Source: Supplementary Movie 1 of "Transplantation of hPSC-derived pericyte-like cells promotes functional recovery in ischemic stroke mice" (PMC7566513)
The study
The authors make pericyte-like cells from human pluripotent stem cells by way of cranial neural crest cells, and compare them with primary human brain vascular pericytes (HBVPs) in culture tests and in a mouse stroke model.

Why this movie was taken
It is the primary-pericyte (HBVP) reference in an in vitro cord formation assay; a separate movie shows the stem-cell-derived cells. Human brain microvascular endothelial cells (HBMECs, 30,000 per well) were seeded together with HBVPs on Matrigel in endothelial medium with VEGF (20 ng/ml) at 37 °C. Single panel: transmitted-light image in grey with red fluorescence overlaid. According to the methods, the HBVPs carry the red protein DsRed-Express2; no label for the HBMECs is described for this assay, so they should be seen only in grey. Live-cell imager. The printed clock runs from 0:00 to 23:30, read as hours:minutes, about 10 min per frame over 142 frames. How long after seeding 0:00 falls is not stated. Scale bar 200 µm.

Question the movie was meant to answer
How do the cells and any cords they form on Matrigel behave over time when endothelial cells are cultured with HBVPs?

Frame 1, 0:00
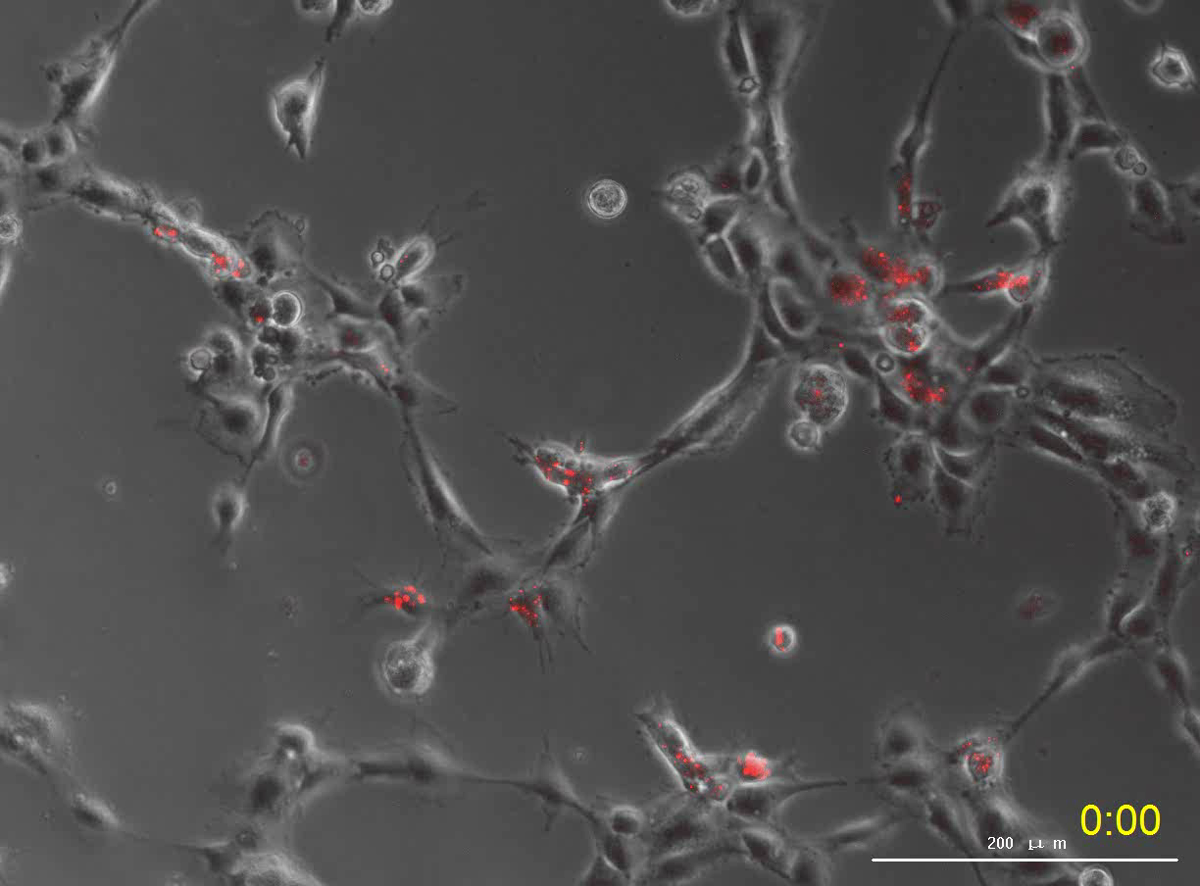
In this co-culture, brain microvascular endothelial cells sort themselves into cords while pericytes, the mural cells that normally wrap capillaries, settle among them. In other work, endothelial cells grip Matrigel's laminin and collagen IV through integrins, pull on the soft gel and one another, and line up along the tension, with VEGF supporting their motility and survival. They also release PDGF-BB, which attracts pericytes through PDGFRβ; pericytes in turn can steady the cords. The test is whether the network lasts once HBVPs are present.

Assembly is already well under way at 0:00: elongated cells join end to end in bridges one to a few cells wide, linking multicellular nodes around cell-free spaces. The network is still immature, since some nodes are spread sheets with ruffled or spiky edges, some bridges are single thin processes, and several rounded cells are poorly attached, perhaps dying.

Most DsRed-positive HBVPs already sit in nodes or against cords, with a few isolated in the gaps. DsRed lies in granules rather than filling the cells, probably because the protein has collected in lysosomes or aggregates, so it marks pericytes without outlining them, and dim HBVPs could pass for endothelium. Nothing here shows a lumen.

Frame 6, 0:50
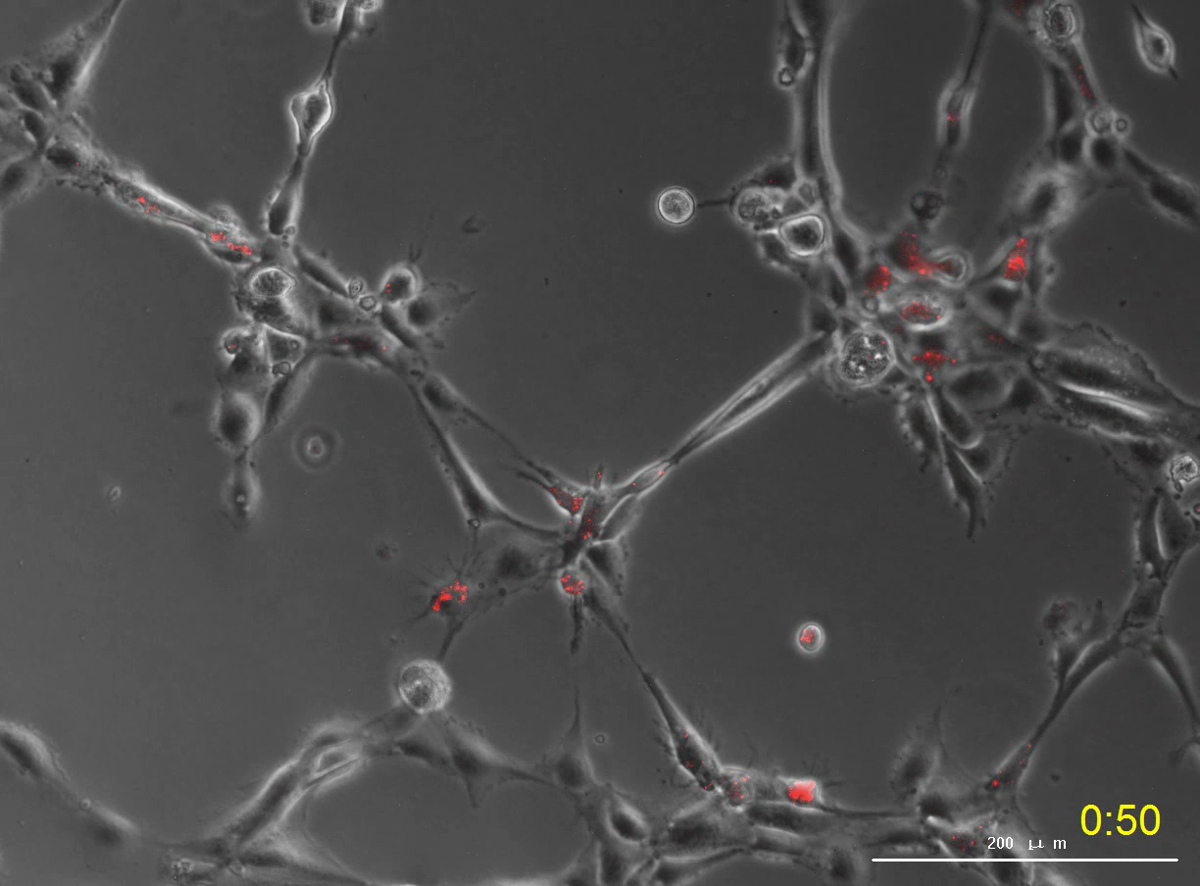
Endothelial cells and pericytes are joining separate pieces into one network while pulling the existing cords taut. In the upper left, the node extends a process that meets a previously detached cell and completes a new bridge. A second bridge forms below the central node: a DsRed-positive cell, blunt at 0:00, stretches toward a thin process from the node and connects it to the lower cord by 0:50. An HBVP therefore probably supplies part of this link, although its overlap with unlabelled endothelium is unclear.

The bridge between the central and right nodes changes from broad and bowed to narrow and straight, while the central node gathers its spread cells. This fits actomyosin contraction transmitted through cell junctions and soft matrix, though cell migration must contribute too. Near the right node, a rounded cell is left on a thin tether as its neighbours draw inward. Most pericytes stay at nodes and cords, so their association persists as the network tightens.

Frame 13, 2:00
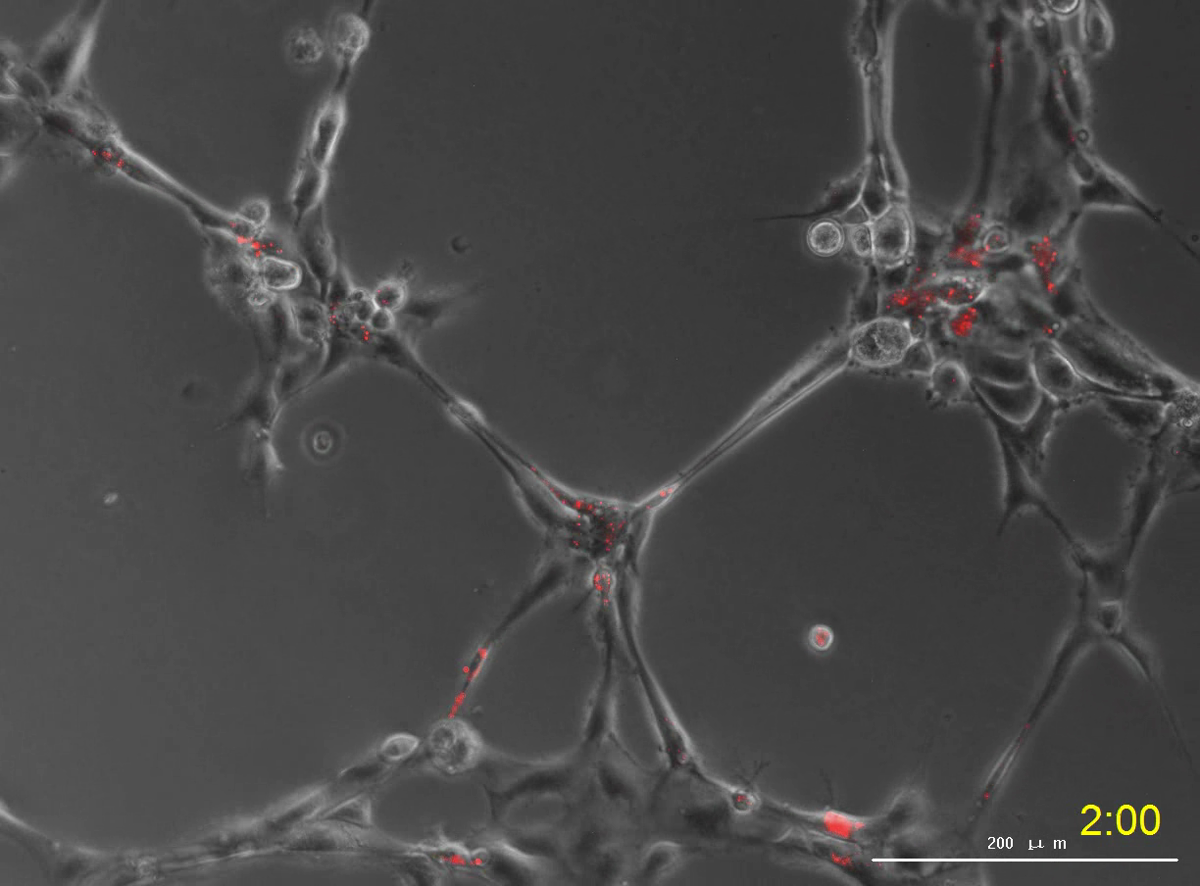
Endothelial cells and pericytes are consolidating the network, merging parallel strands into thicker cords while closing one new loop. Two strands between the upper-left and central nodes zip into a single cord, their narrow gap disappearing progressively. Shared cadherin junctions and actomyosin tension probably drive this.

Left of the central node, the spiky HBVP already attached to the lower cord loses its side protrusions and lengthens into a slender bridge, its DsRed granules strung along it. The lower cord moves away meanwhile, so the pericyte is probably stretched by tension as well as elongating actively; unlabelled endothelium may share the link.

Below the right node, a pointed group of cells meets a process from the right-hand cord by 2:00. The node's DsRed-positive cells cluster more tightly, and the rounded tethered cell is drawn back against its neighbours. Recruitment is incomplete, though: the isolated, rounded DsRed-positive cell stays put and unspread, which does not by itself show poor viability.

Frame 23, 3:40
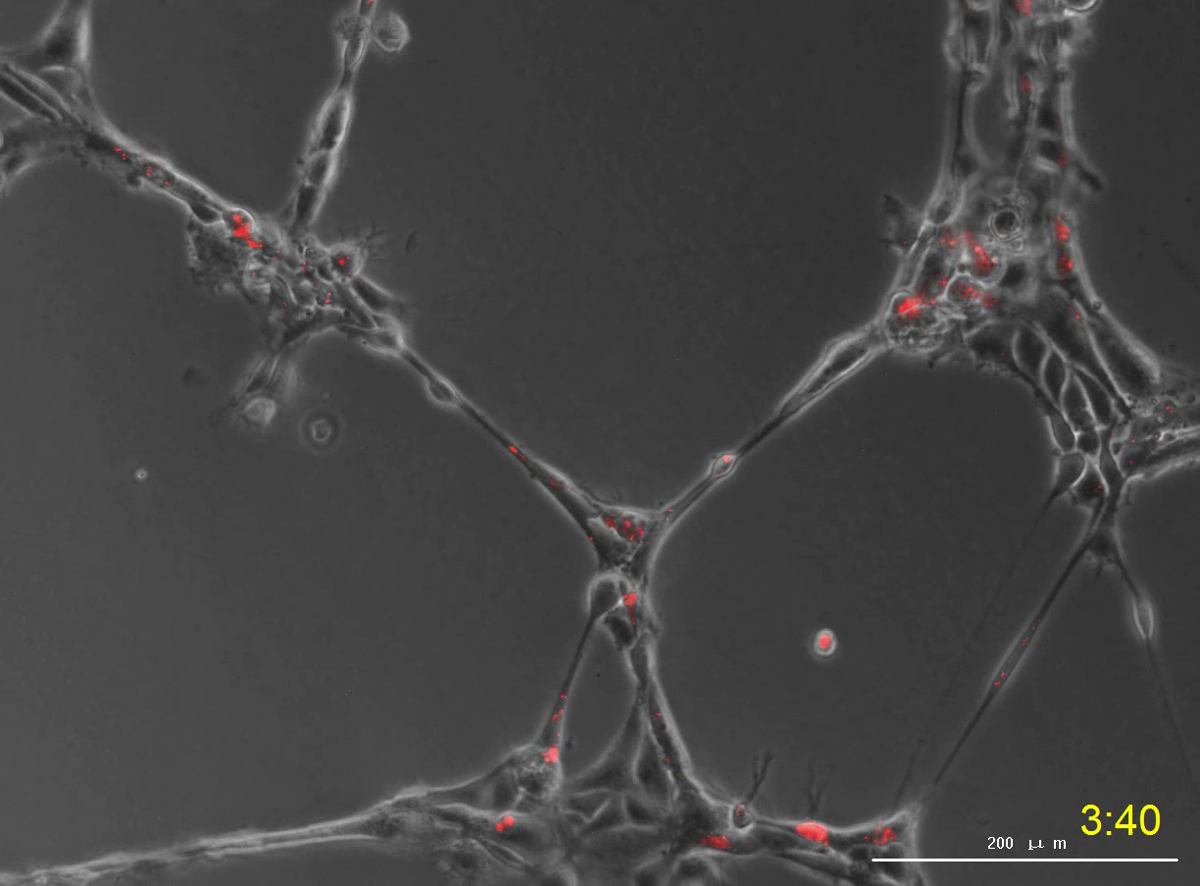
The cells are now coarsening the network: loops collapse and strands fuse. The loop closed below the right node by 2:00 shrinks steadily until its borders meet and the gap fills with slender cells aligned side by side. Likewise, two strands below the central node zip together from the top down, and the cords above the right node draw closer. Contractile pull, with junctions spreading wherever strands touch, probably explains this; cell migration would add to it.

That contraction loads the remaining links. The junction below the right node moves up toward it, leaving its bridge to the lower cord longer and thinner, while the upper-left node's lower protrusion retracts to a rounded tip and the base of its upper branch thins to a slender contact.

HBVPs stay with the cords. One small DsRed-positive body travels about 50 µm along the central-right bridge, farther than either end shifts, suggesting a pericyte migrating along the cord. The HBVP-containing lower-left link persists, and the isolated HBVP remains unrecruited.

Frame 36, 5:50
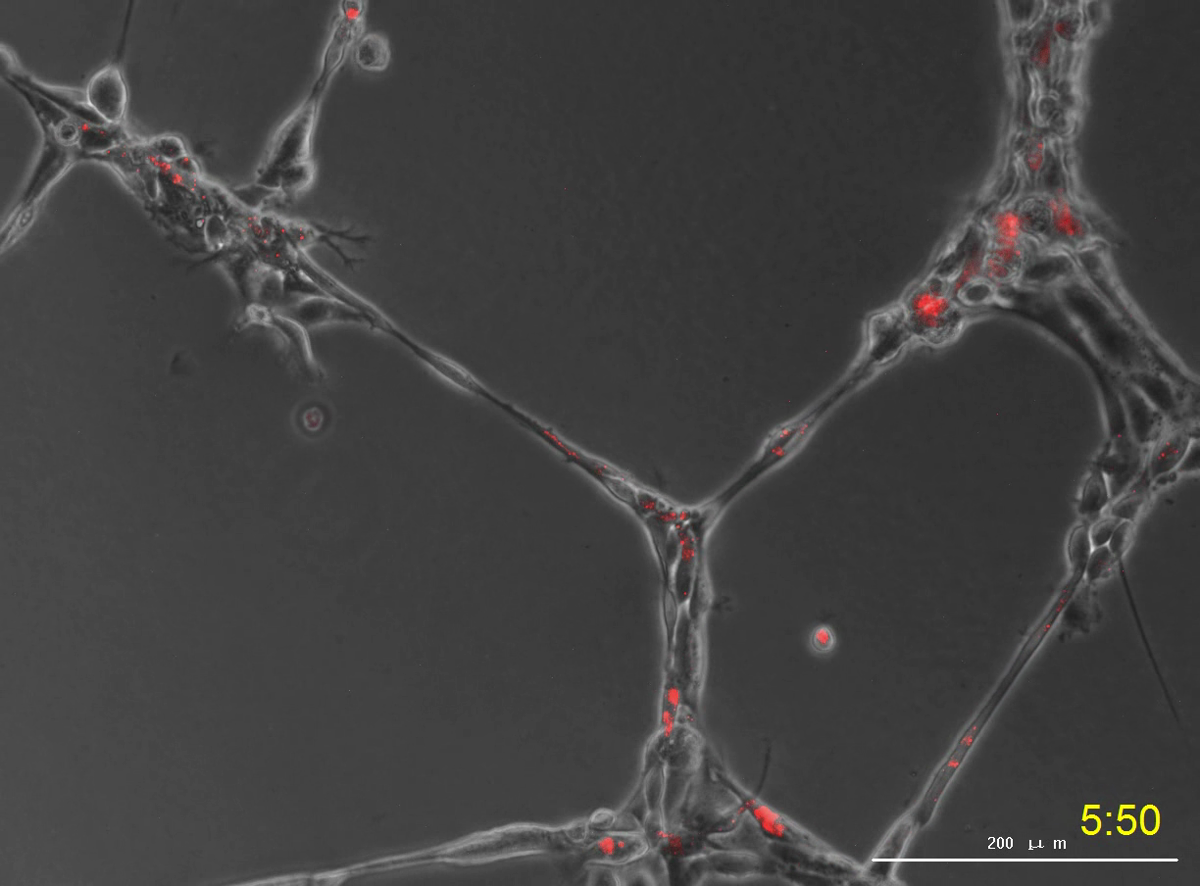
The cells are now turning a sprawling network into fewer, thicker cords. The HBVP-containing lower-left link swings inward and zips onto its neighbouring cord from the top down, eliminating the gap between them by about 5:10. The rounded cells below the central node simultaneously elongate along the merged cord, and DsRed granules from the node spread into it. The lower cord is moving away, so tension probably aligns these cells while they also crawl and intercalate. The slits between them are not evidence of a lumen.

The right node compacts likewise: strands above it fuse, and the meshwork below closes into aligned cells. Its thin bridge to the lower cord survives by thickening. After 4:40, a DsRed-positive cell leaves the lower corner and advances up this bridge as the corner moves the opposite way, so active pericyte migration is likely. The neighbouring tether instead loses its cell body to the junction, leaving a bare thread. The isolated HBVP remains unrecruited.

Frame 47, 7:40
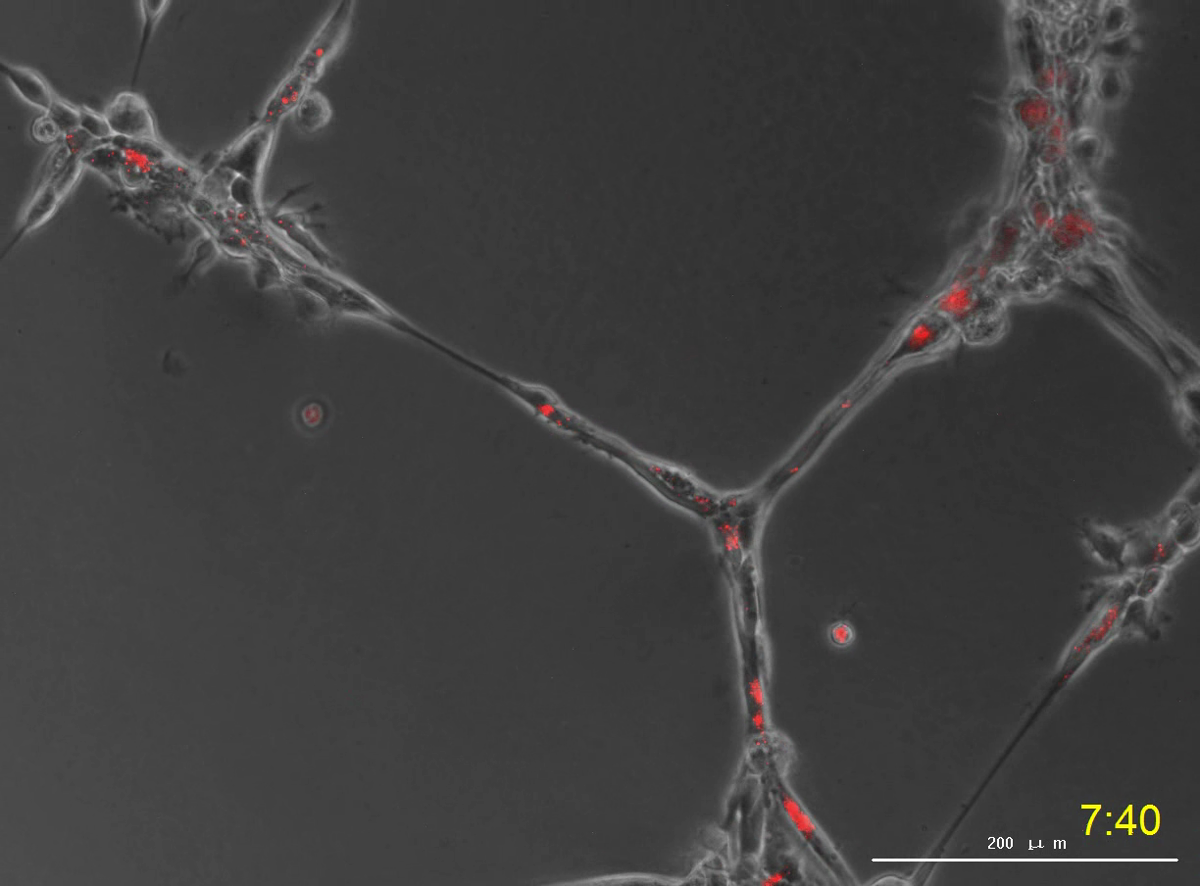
The network is concentrating its cells into fewer taut cords, and one link is being emptied. The bridge from the right-hand junction to the lower cord loses its cell body: by 6:30 its DsRed-positive segment ends bluntly above a thin thread, and by 7:40 it has drawn up to the junction. Probably the lower adhesion slipped and contraction pulled the cell in. A thread still spans the gap, so the bridge's thickening was temporary.

In the central-right bridge, an HBVP instead integrates. It first bulges and moves toward the central junction, then after 6:40 flattens, its granules spread along a more even cord. This looks like active spreading under tension. Slits in the cord below also close.

The upper-left node withdraws its lower protrusions and secures its upper branch, whose slender base broadens into a firm junction. Along that branch an HBVP travels about 50 µm toward the node by 6:50, overtaking a rounded cell on the branch's side that moves only about 15 µm, so it is probably crawling. From about 7:00 the two shift together, as expected if traction then draws in the whole branch. The isolated HBVP remains round and unrecruited.

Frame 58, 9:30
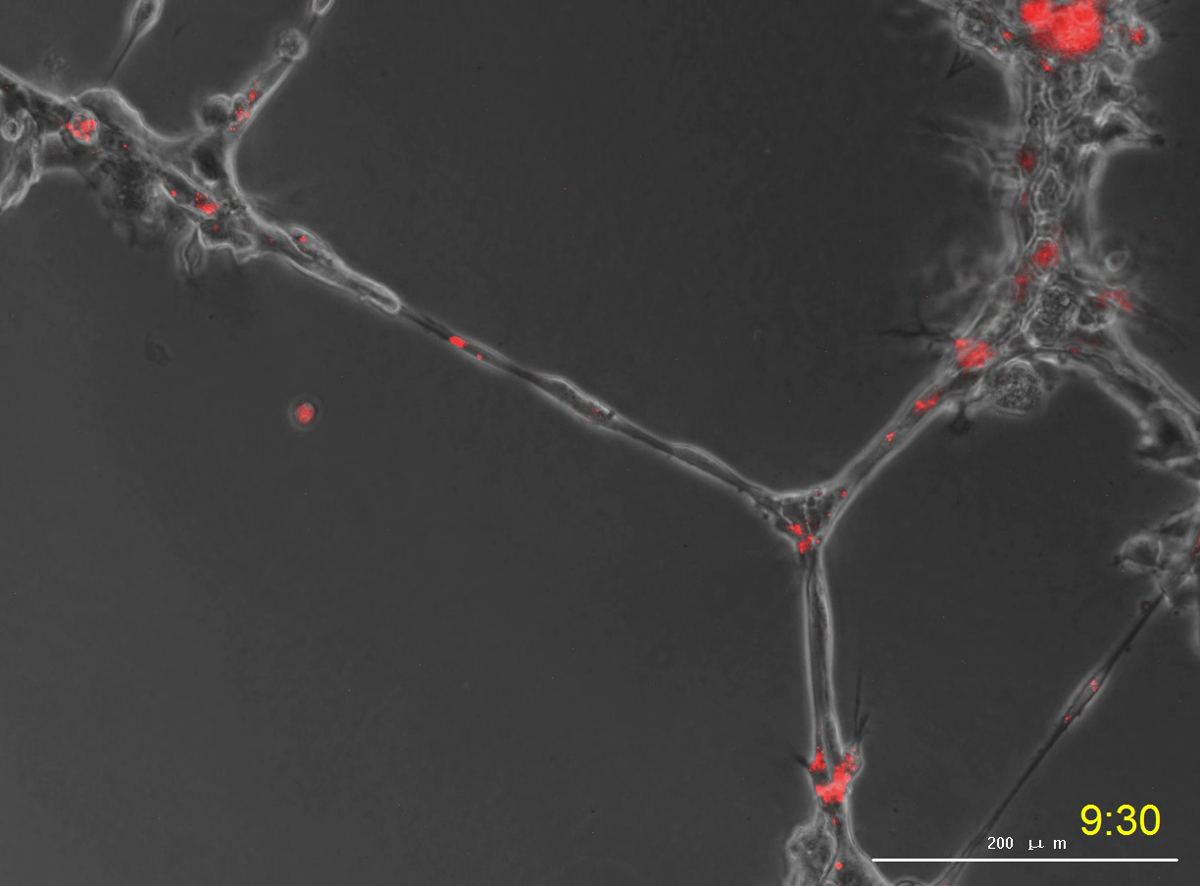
HBVPs are now moving independently of the contracting network, and one joins it. The isolated, round HBVP beside the cord below the central junction sets off by 8:20, elongates with spiky processes trailing behind it and travels about 55 µm in an hour, while the cord also sweeps toward it. It touches the cord by about 8:50 and merges with its DsRed-positive cells by 9:30, so its long rounded phase was not loss of viability; the one in the left gap stays round. Active migration is likely, perhaps guided by PDGF-BB or by tension in the gel.

On the long left cord, an HBVP leaves the neighbouring bulge after 8:40 and travels toward the upper-left node, while the central junction is pulled the opposite way. Another moves from the right-hand junction back down the bare thread, so that link is being repopulated.

The right column also slides down, bringing a dense DsRed-positive cluster into view, probably aggregated HBVPs gathered by the same contraction.

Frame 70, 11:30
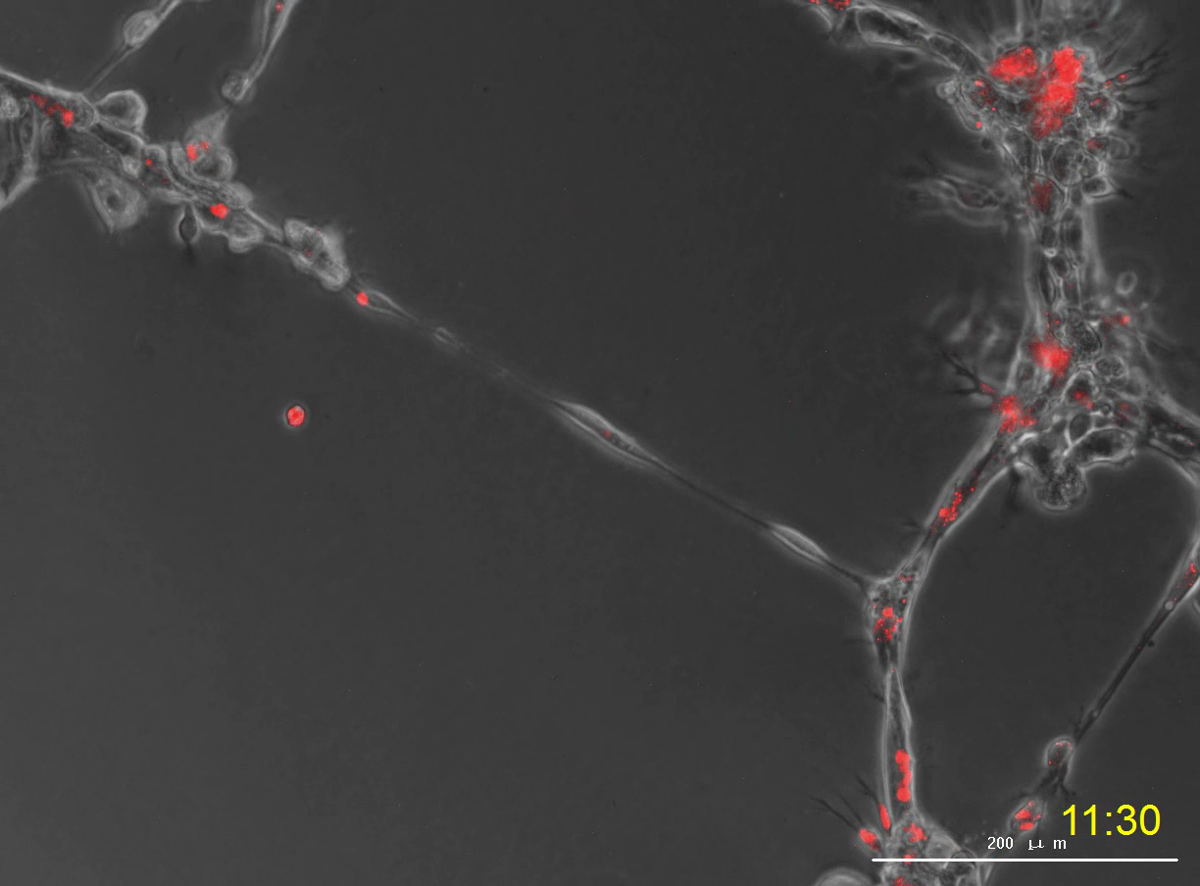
The network is now straining its weakest link. The right column and central junction draw toward the lower cord, with the junction shifting roughly 75 µm, and the long left cord lengthens and thins. Its cells separate into spindles joined by fine processes, and by 11:30 the stretch nearest the upper-left node is a barely visible thread. The HBVP there continues toward that node, so its departure may help empty the segment, although tension also contributes.

Cells in the upper-left node and beneath the right node change from flattened to rounded, lobed shapes. They are probably losing matrix adhesion under contraction; early damage is possible, but no death is visible.

Pericytes keep redistributing: from about 10:30, HBVPs at the lower node stretch up the cord while the node itself moves down, which favours active migration. On the right-hand thread, the descending HBVP rounds up near the lower cord by 11:30, so repopulation has not rebuilt a full bridge. The isolated HBVP stays round.

